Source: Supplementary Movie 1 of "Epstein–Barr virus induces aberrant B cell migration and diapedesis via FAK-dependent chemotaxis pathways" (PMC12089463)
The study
The authors infect primary human B cells (CD19+, from peripheral blood) with EBV in culture and ask whether and how infected cells migrate and cross endothelial layers, and which signals are involved. They also use a mouse infection model.

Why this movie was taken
It is part of the basic description of B cell behaviour in a 3D matrix. EBV-infected B cells (wild-type virus in the methods is strain M81) were embedded in bovine collagen I (1.5 mg/ml) at high density (3 x 10E5 cells/ml), untreated, at 37 °C. Companion movies film resting B cells, stimulated B cells, infected cells at low density and inhibitor-treated infected cells. Single greyscale panel that looks like transmitted light; no fluorescent marker is described. Cells lie at different depths, so some are out of focus. Olympus Fluoview 1000 microscope; one image per minute over 15 min (15 frames). No clock or scale bar is visible, and the scale is not given.

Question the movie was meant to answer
Do EBV-infected B cells embedded in collagen change position or shape over 15 min, and if so, how?

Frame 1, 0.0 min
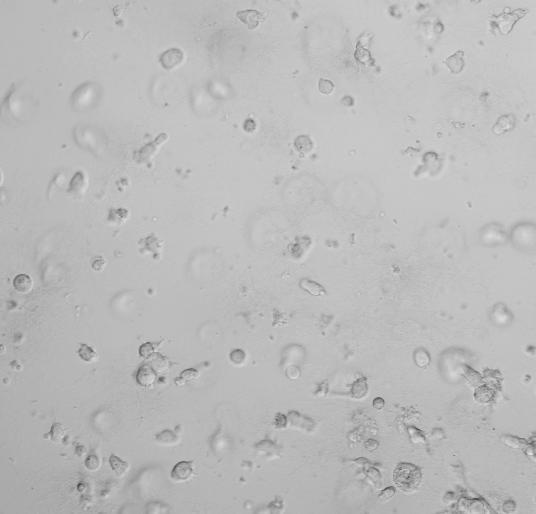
The cells are primary human B lymphocytes carrying EBV, suspended in a mesh of collagen I fibrils and visible only because they refract light differently from the gel. From other work, EBV latent proteins such as EBNA2 and LMP1 turn small resting B cells into enlarged, proliferating blasts with altered adhesion molecules and chemokine signalling. Lymphocytes in collagen usually move in an amoeboid way: actin pushes out a leading edge, myosin II contracts the rear into a uropod, and the cell squeezes through the pores with little adhesion or matrix digestion. The experiment asks whether infected cells do this untreated, with no added attractant described.

The population is already heterogeneous. Some cells are smooth and round, as expected of unpolarised cells, while others are elongated, wedge-shaped or drawn out into a blunt extension, and one beside a small ragged body has a long, thin process. These asymmetric shapes suggest an active, polarised cortex, but a still image cannot separate migration from probing in place or a fixed shape. Several cells touch in small clusters, perhaps through adhesion or recent division. Granular, fragmented bodies are probably dying cells and debris. Without a marker, the infection status of each cell is unknown.

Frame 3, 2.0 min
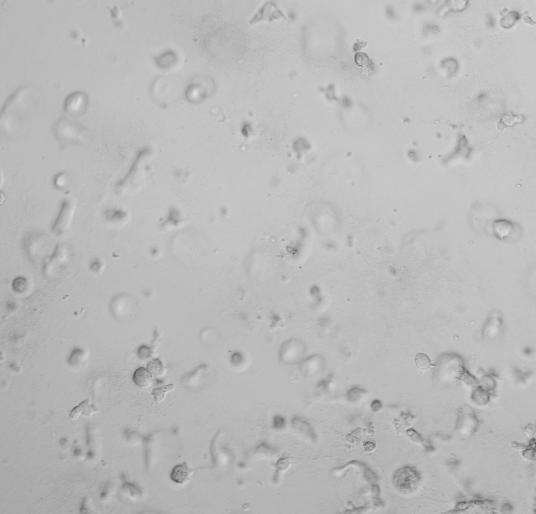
A subset of the B cells is migrating, remodelling the cortex within a minute as it moves. One cell among debris toward the upper right stretches into a wedge, then becomes three-pronged about one to two cell diameters away. On the opposite side, a blunt-ended cell turns irregular and then long and narrow. This fits amoeboid movement, with actin-driven extensions finding pores and myosin II probably pulling the body through. The prongs could be competing protrusions, although actin and myosin are not visible here.

Round cells and granular bodies nearby barely move beyond a slight shared drift, so the motion comes from the cells rather than from flowing gel. The elongated cell near the centre becomes compact and then blurs, either contracting or turning and moving in depth, and one-minute gaps make such identities uncertain. A round cell on the right now extends a short process while staying put, so protrusion need not mean migration. The earlier asymmetric shapes were therefore often dynamic, but infection's role needs the resting-cell comparison.

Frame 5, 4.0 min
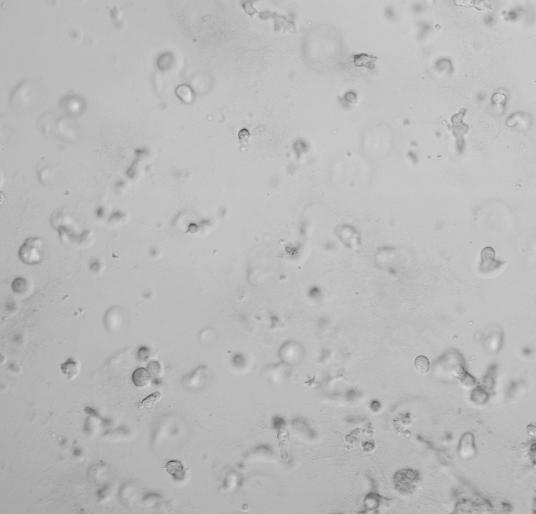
The motile B cells are running through cycles of protrusion and retraction, and some appear to squeeze through constrictions. The rounded cell at the far right first becomes two-lobed, then by 4 min advances about a cell diameter, with a broad, pointed lobe joined at a waist to a small round knob. A spreading front dragging its uropod through a collagen pore would look like this, though neither fibrils nor nucleus can be resolved and two overlapping cells are possible.

The three-pronged cell replaces its spread arms with one narrow tail and an irregular, knobbly body, supporting the idea that competing protrusions resolve into one axis, probably as myosin II retracts the losers. The stationary round cell further down has lost its short process within a minute, so that was transient probing.

An elongated cell pulls away from the cluster of three round cells, which stays put, so contact with neighbours need not hold a cell. These cells share no obvious direction, as expected without an imposed gradient.

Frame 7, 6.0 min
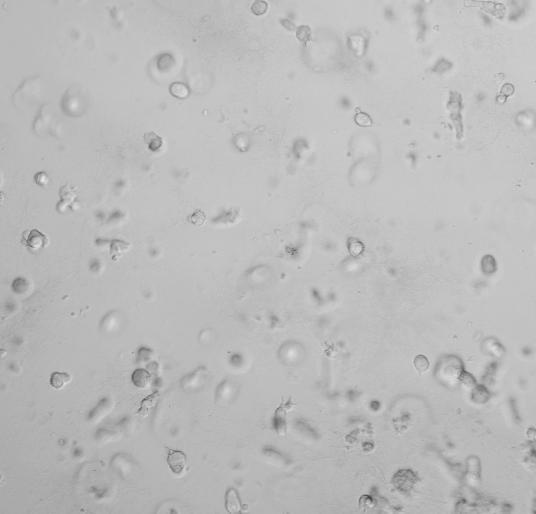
The motile B cells are coupling rear retraction to new protrusion. In the lower centre, one cell draws in its long tail by 5 min as it passes across a dark round body that does not move, then sends branched projections from the opposite end by 6 min, probably actin probing gel pores. Another, in the upper right-centre, advances more than a cell diameter and ends with a small knob facing its starting point, as expected of a uropod. The formerly three-pronged cell moves with its narrow tail behind, strengthening the idea that it settled on one axis.

The far-right two-lobed cell halts after its advance. Its pointed lobe thins to a process and vanishes while the round body barely moves, so that lobe did not become the new front. A blurred extension emerges from the body's other side, probably a process reaching to another depth, although a second overlapping cell is possible.

Shape change also occurs without travel: the cell beside the round cluster becomes compact, then ragged, nearly in place, while one at the far left raises ruffle-like folds. Others sharpen or blur, suggesting movement in depth.

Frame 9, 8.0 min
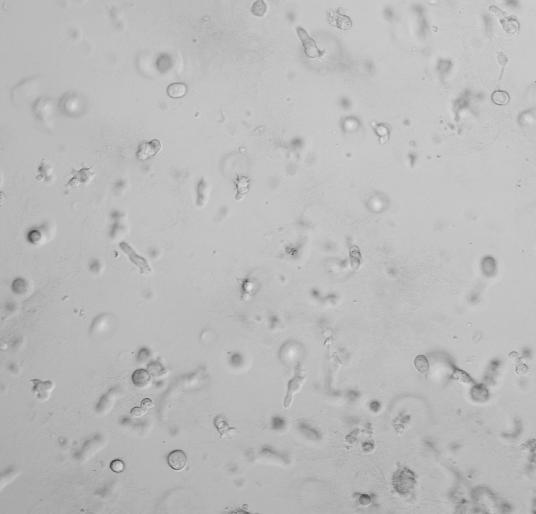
The motile B cells are passing their bodies through narrow points in the gel, then tapering behind. At top centre, two lobes joined by a waist merge into one wedge with a broad front and blunt tail. At upper right, a small knob grows as its partner lobe shrinks until one round cell remains, as if contents flowed through a pore, though overlapping cells are possible. On its far side the same cell grows a thin process with a swollen tip, about two cell diameters out by 8 min, so it is reaching away while its bulk is rounded up. Myosin II squeezing the rear probably drives the passage, as in dendritic cells crossing narrow gaps (PMC11970720).

A cell left of centre loses its forked front, bends, then straightens into a narrow rod and advances away from its tail, resolving onto one axis. The once three-pronged cell at upper right does the opposite: its front splits into two parallel lobes at 7 min and then blurs, so commitment to one axis can be lost, unless a second cell has come alongside. The lower-centre cell carries its bulk into its branched front, leaving the immobile dark body behind.

Probing elsewhere is reversible: a pointed cell near the bottom rounds up in place. Two neighbours left of centre travel together, but others head elsewhere, and most round cells barely move.

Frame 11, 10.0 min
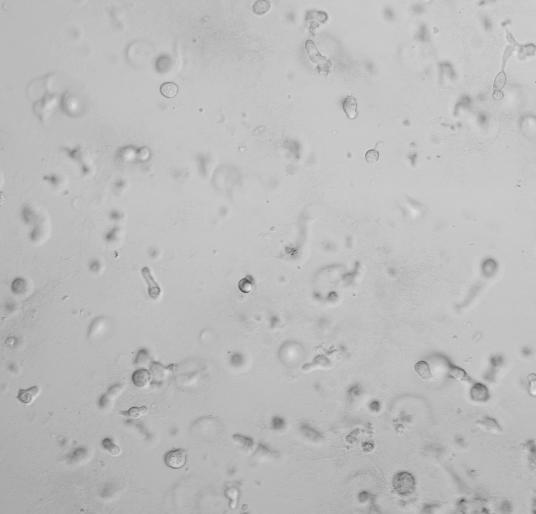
The infected B cells are moving their bulk through narrow connections, and a rounded cell can re-enter this cycle. At the upper right, the round cell joined to a thin process shrinks to a knob while a spindle-shaped body swells above it along that process. Its contents probably flow forward through a gel constriction, leaving a uropod. A separate branched cell arrives beside the tip of the process by 9 min and moves off toward the edge of the field, and its contact or overlap hides where the front ends.

The rod-like cell left of centre flares at its front, then advances about a body length with a narrow tail behind. Right of top centre, another rounds up as it travels, still trailing a thin process, so travel does not need an elongated body.

Near the lower left, a round cell becomes pear-shaped, then two-lobed, and shifts over a cell diameter, so rounding can be a pause, though others remain nearly still. The halted far-right body does not move, yet the blurred extension beneath it lengthens to about two cell diameters by 10 min. This is probably one cell probing far without following, or a second cell at another depth. Ragged cells at left blur within a minute, suggesting movement in depth.

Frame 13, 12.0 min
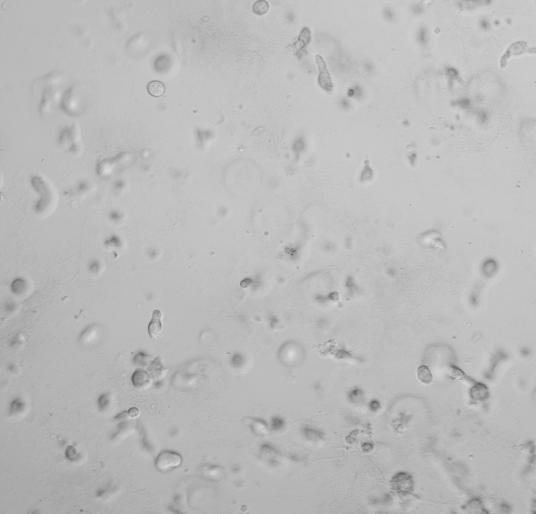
The infected B cells keep travelling by carrying their bulk into a leading extension. At the upper right, the terminal knob merges into the spindle by 11 min; by 12 min the narrow process is gone and a thick, curved body fills the place where its tip met the branched neighbour. That neighbour's body has already passed out of the field, so the second cell follows much the same path, perhaps along the same gel track. The strand still running ahead of it could be its own front or the neighbour's trailing rear. The rear was drawn in meanwhile, probably by myosin II.

The rod-like cell left of centre pushes out short spikes at its front at 11 min, then loses most of them and shortens as it advances, as if brief actin probes come before the body follows. Right of top centre, the round cell trailing a thread becomes irregular, then pear-shaped as it moves away from its tapered rear, so rounding there was a phase of migration.

One round cell at upper left glides most of a diameter with no visible polarity while its neighbours hardly shift; being carried or pushed remains possible. The cluster of three stays put, although one member pushes out and reshapes lobes on its free side, so a cell in contact can probe without leaving.

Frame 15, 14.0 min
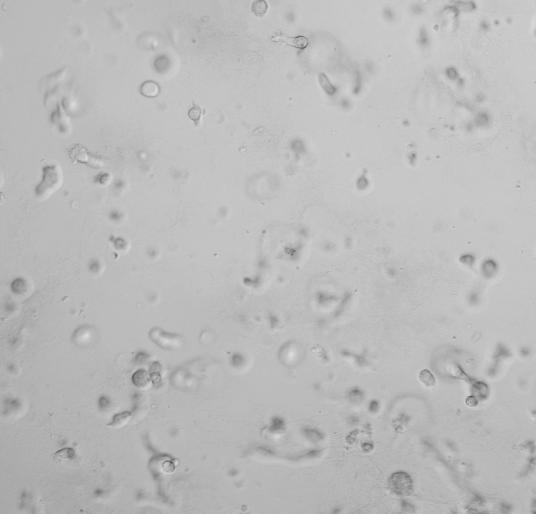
The infected B cells are still migrating, and several now turn, so their polarity can be reset within a minute or two. At top centre, a cell gathers its body into a round knob and fans out branches at 13 min; by 14 min one narrow, spiky-tipped extension remains to the side, again suggesting one branch wins. The rod-like cell left of centre shortens, then re-elongates almost at right angles to its former axis, probably by building actin at a new front.

Below centre, a spindle-shaped cell pulls away from granular material and becomes branched, leaving the material behind. A cell at left moves one to two diameters with a ruffled front and trailing tail, and the curved upper-right cell leaves the field.

Near the bottom left, long arms now surround a round body, but overlapping cells could explain this. The round cell at upper left again shifts slightly, still without visible polarity. Many rounded cells barely move, so migration remains confined to a subset, and these frames alone cannot attribute it to EBV.

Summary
The B cells work as individual amoeboid movers in a collagen mesh: a cell probes the gel, commits to one front, passes its body forward and draws in its rear. Actin protrusion and myosin II contraction probably drive this, but neither is visible here. At 0 min the population already mixed round with elongated cells. By 2–4 min some were travelling, and a three-pronged cell had settled on one axis with a single tail, though its front split again at 7 min. At 4–6 min processes extended and withdrew, some without travel. At the upper right a cell grew a thin process by 8 min; from 8 to 11 min its round body shrank to a knob as a spindle-shaped body grew along that process, probably its bulk flowing through a narrow gap. By 12 min its bulk had reached the place where the process tip had been. From 6 to 14 min a cell left of centre turned a forked front into a rod, advanced, shortened and then turned. Many rounded cells, including most of the three-cell cluster, barely moved throughout. Travelling cells shared no obvious direction, as expected with no imposed gradient.

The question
Yes: a subset of cells changes both position and shape. They elongate, branch, form waists and tails, round up and turn, often moving one or more cell diameters within minutes. The upper-right sequence at 8–12 min and the rod-like cell at 8–14 min show this best, while nearly still neighbours argue against bulk gel flow. Shape change without travel occurs too: the far-right body halted by 5 min and stayed put while a blurred extension, probably its own, reached out and changed direction beside it. The movie answers the descriptive question clearly, but only partly how: one-minute gaps, movement in depth and the missing scale prevent reliable speeds and some identities. In the companion movies nearly all resting B cells stay round and in place, whereas CD40L/IL-4-stimulated cells include both crawling and still ones. Motility therefore goes with an activated state and is not unique to EBV. One film per condition cannot show how much of it EBV itself causes.

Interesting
First, a round cell at upper left shifts about two diameters between 4 and 14 min without a visible front or tail, while a nearby cell stays put. It may move by small blebs or hidden protrusions, or be pushed. The displacement is fairly certain, the mechanism is not. Fast 3D imaging with a membrane dye and tracer beads would separate these.

Second, branched fronts repeatedly reduce to one extension (2–4, 6–8 and 13–14 min). This suggests that protrusions compete, perhaps for actin or for the easiest pore for the nucleus. Confidence is moderate, since overlap confuses some cases and one resolved front later split again. Actin and nuclear labels with collagen reflection imaging, plus varied pore size and ROCK inhibition, would test it.

Third, movers and near-still cells coexist. They could differ in infection, viral latency programme, cell cycle or viability, or simply be pausing, as some rounded cells later moved. The heterogeneity is clear, its cause unknown. Longer tracking followed by EBNA2, LMP1 and viability staining of the same cells could explain it.

